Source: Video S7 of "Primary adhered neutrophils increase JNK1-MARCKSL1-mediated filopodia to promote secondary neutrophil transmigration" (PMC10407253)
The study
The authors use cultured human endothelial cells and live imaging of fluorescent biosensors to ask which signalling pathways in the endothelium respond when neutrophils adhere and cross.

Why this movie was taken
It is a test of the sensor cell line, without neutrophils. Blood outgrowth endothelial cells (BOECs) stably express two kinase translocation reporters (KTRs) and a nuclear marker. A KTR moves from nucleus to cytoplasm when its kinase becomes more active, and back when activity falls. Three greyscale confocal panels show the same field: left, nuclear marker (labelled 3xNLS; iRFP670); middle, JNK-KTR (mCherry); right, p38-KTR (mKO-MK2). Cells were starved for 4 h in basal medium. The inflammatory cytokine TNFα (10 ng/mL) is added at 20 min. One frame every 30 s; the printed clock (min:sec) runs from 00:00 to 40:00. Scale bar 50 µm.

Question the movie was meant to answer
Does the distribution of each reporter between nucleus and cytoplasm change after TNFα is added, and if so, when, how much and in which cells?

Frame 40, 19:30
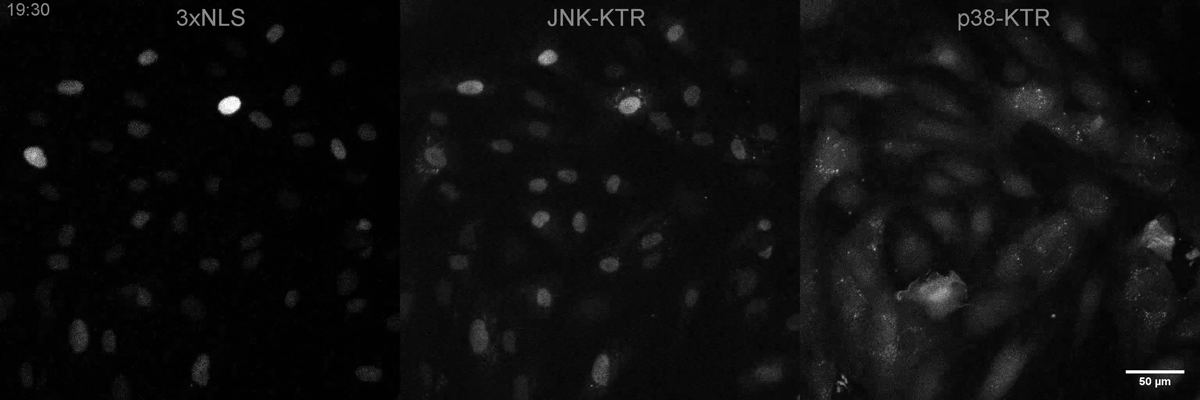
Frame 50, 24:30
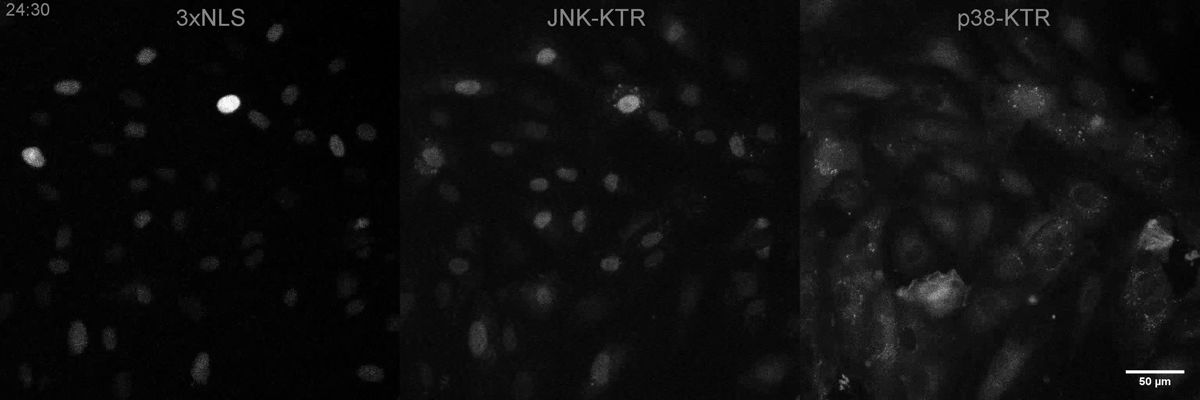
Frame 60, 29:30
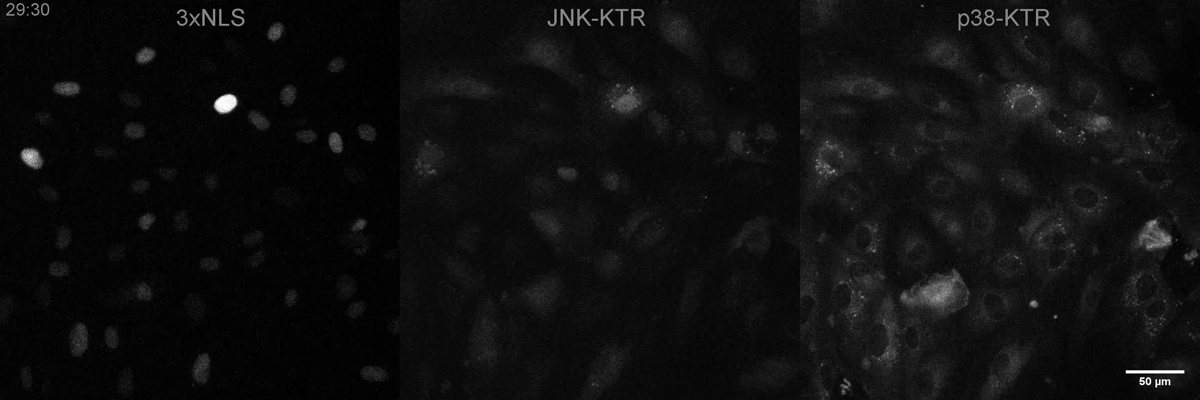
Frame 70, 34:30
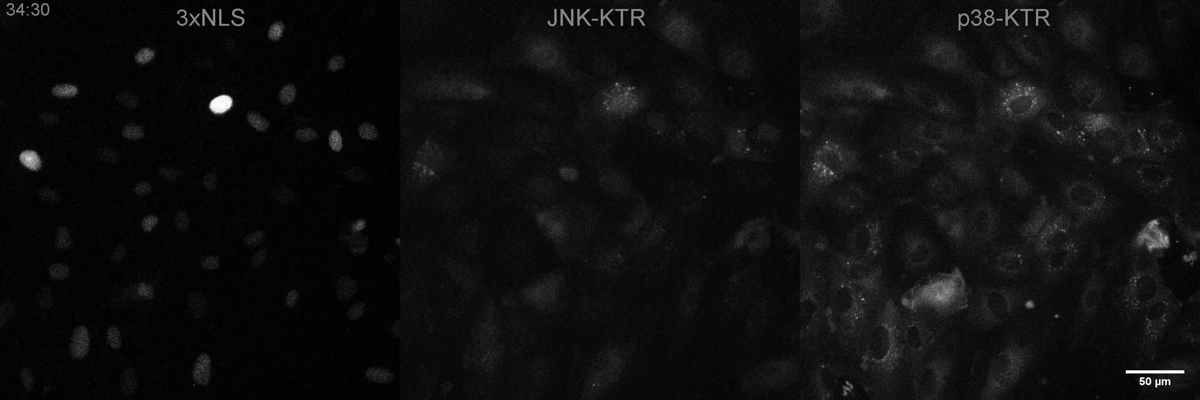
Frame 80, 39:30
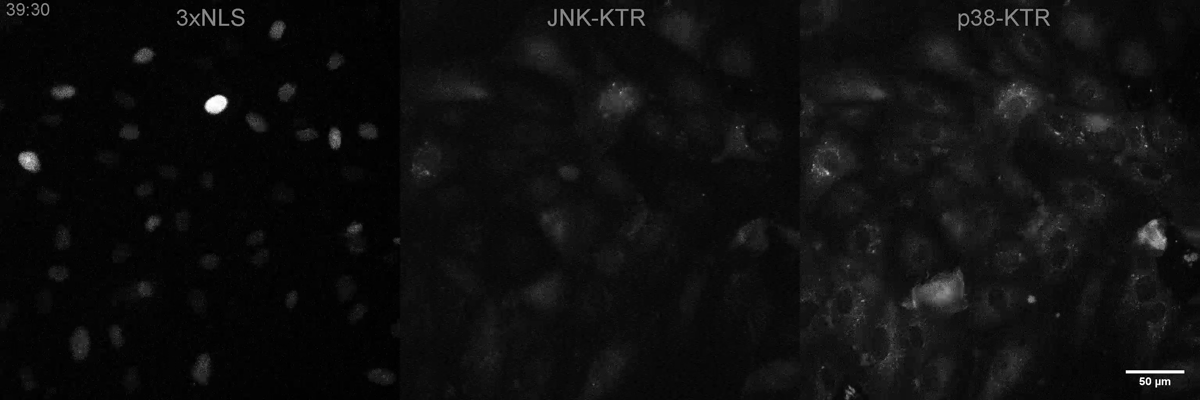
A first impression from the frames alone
A neighbouring cluster activates p38 without matching JNK for several minutes. Seen: at 27:00-29:30 these cells have p38-KTR dark nuclei or perinuclear rings while JNK-KTR is still visible in their nuclei. Elsewhere the two reporters shift within a minute or two of each other. An upper-left cell with a similarly bright JNK-KTR nucleus empties by about 27:00, so reporter load alone is a poor explanation. Inference: adjacent cells share a weaker or slower MKK4/7-JNK arm, or a higher JNK phosphatase level. Clustering could come from shared lineage in these outgrowth cells or from local contact.

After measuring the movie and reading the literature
JNK sensor lags p38 sensor; clustering unproven
After TNF is added, the JNK sensor leaves the nucleus about one to one and a half minutes after the p38 sensor in most endothelial cells of one field; five cells in a row lag visibly, but so do four scattered cells, and one field is too small to tell a true neighbourhood from chance.

TNF makes endothelial cells activate p38 and JNK, and each sensor then leaves the nucleus. The first reader saw a row of cells, running right from the brightest nucleus, where p38 had responded and JNK had not, and proposed that neighbours share a weak JNK arm. Two needed tests are lacking: a second field of this kind was not available, and the spatial test on this field is weak.

The sight is real. In 5 of 5 row cells, between 27:00 and 29:30, the p38 shift was 69-99% complete and the JNK shift 7-48%, against 107% and 83% for other cells. Rescaling to the peak keeps all five; the crops agree.

The row is not unique. Four of the other 32 cells are as discordant and lie elsewhere. Beside the row, cell 6 lags only 0.6 min, and row cell 15 only 1.2. The row is also late for p38 (26.5 against 24.9 min). More broadly, JNK follows p38 in 34 of 37 cells by a median 1.3 min; other definitions give 27-35 of 37 and 1.0-2.0 min.

Is the row a neighbourhood? Lag shows no significant clustering (Moran p=0.81, scan p=0.40), nor does the gap at the named times; one of six binary tests gave p=0.04. But when I planted a 2-4 min delay in these same five cells, the tests found it in only 11-38% of trials. The row also lags more than the rest by several measures (p 0.015-0.043, though 0.14 at 75% crossing), in a comparison biased by choosing the row first. So clustering is neither shown nor excluded.

I favour ordinary variation in response speed plus a general p38-first order, about 60%; a truly local slow group is about 20%. The causes are untested: no MKK4/7, phosphatase or lineage marker was measured, and p38-first could come from sensor design. The reader was right that sensor load explains little: lag is unrelated to brightness, and bright cells 2 and 5 are early. Far-red bleed-through (0.046) could brighten cell 8. Less nuclear p38 sensor at rest goes weakly with longer lag (rho -0.39, uncorrected), also outside the row, but does not single out the row.

The paper's Fig S1F/G plots both sensors, and the p38-first order and spread can be seen there; Fig 3 shows neutrophils instead. The text calls the JNK response homogeneous; here half-times span 23.5-35 min, the latest from a poor fit. Heterogeneous responses in such sensors are known. What is new is a per-cell lag and map from one field.

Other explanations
1. A local group sharing slower signalling, by lineage or contact (20%); in the specific form of a weak MKK4/7-JNK arm or high JNK phosphatase, under 10%. For: 5/5 v 4/32 discordant. Against: post hoc choice, p38 late too, fast neighbour 6, lags as large in 4 distant cells, no significant clustering (underpowered). No MKK, phosphatase or lineage marker was measured.
2. Reporter load (4%). For: the authors sorted the lowest 25% because JNK-KTR range falls with expression. Against: lag v NLS rho 0.00, JNK-KTR -0.17, p38 reporter -0.18, all n.s. (n=37); cell 2 is as bright in JNK-KTR as cell 8, cell 5 somewhat less, and both exit by about 25 min. The first reader's doubt about load is upheld.
3. iRFP670 bleed-through into mCherry (3%). For: Fig S1C gives 0.046; final nuclear excess correlates with NLS (rho 0.47, p=0.003); cell 8 is near saturation. Against: cell 16 (NLS 126) loses its nuclear excess; 10, 12, 13 are dim in NLS. May inflate cell 8.
4. Higher basal p38 activity slows JNK (8%, overlaps 1). For: less nuclear p38 reporter at start goes with longer lag (rho -0.39, p=0.017; -0.38, p=0.031 in the 32 non-row cells; -0.34, p=0.039 after p38 brightness). Against: one of eight covariates, uncorrected; the ratio is blurred by ring geometry; it does not explain the row well (row starting ratios -0.03 to 0.43, others' median 0.30); no inhibitor.
5. Uneven TNF arrival (5%): no half-time trend with x or y (p>0.1), so a simple gradient is unlikely; a local delay would fit p38 being late too.

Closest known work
Nearest opened: PMC10407253 (source): same experiment; population curves already show the order and spread. Left as new: only the per-cell paired lag and the map, in one field.
PMC8977056 (opened, passages): KTRs in HeLa, large kinetic heterogeneity, no correlation of response with expression except lower responses in some of the brightest cells. Differs: ERK/Akt, GPCR ligands.
PMC7723811 (opened, passages): ERK, JNK, p38 relocation sensors; isogenic heterogeneity analysed for ERK. Differs: no JNK-p38 lag in the passages read.
PMC12704300 (opened, passages): SAPK-knockout HeLa; discusses p38 suppressing JNK's upstream pathway, though no obvious change in JNK activation magnitude on p38 knockout in HeLa. Bears on rival 4; not single-cell timing.
Lead from memory, not found in ten searches and not opened: Miura et al. 2018 Cell Reports on cell-to-cell heterogeneity in p38-mediated cross-inhibition of JNK; if as remembered, the nearest known kind.

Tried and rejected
Neighbour correlation and neighbourhood scans for lag, JNK time, p38 time and gap: none significant; then a power check showed they would usually miss a 2-4 min effect in this row, so this null is weak. Reporter level, NLS level, nuclear area, position: no relation to lag. Bleed-through: minor, not excluded for cell 8. Scaling to the final p38 level as cause of the lag: scaling to peak keeps the sign but shrinks the median to 1.0 min at half and at 75%. Failed first script. A guessed PMC id for the remembered paper was unrelated. ERK comparison is crude.

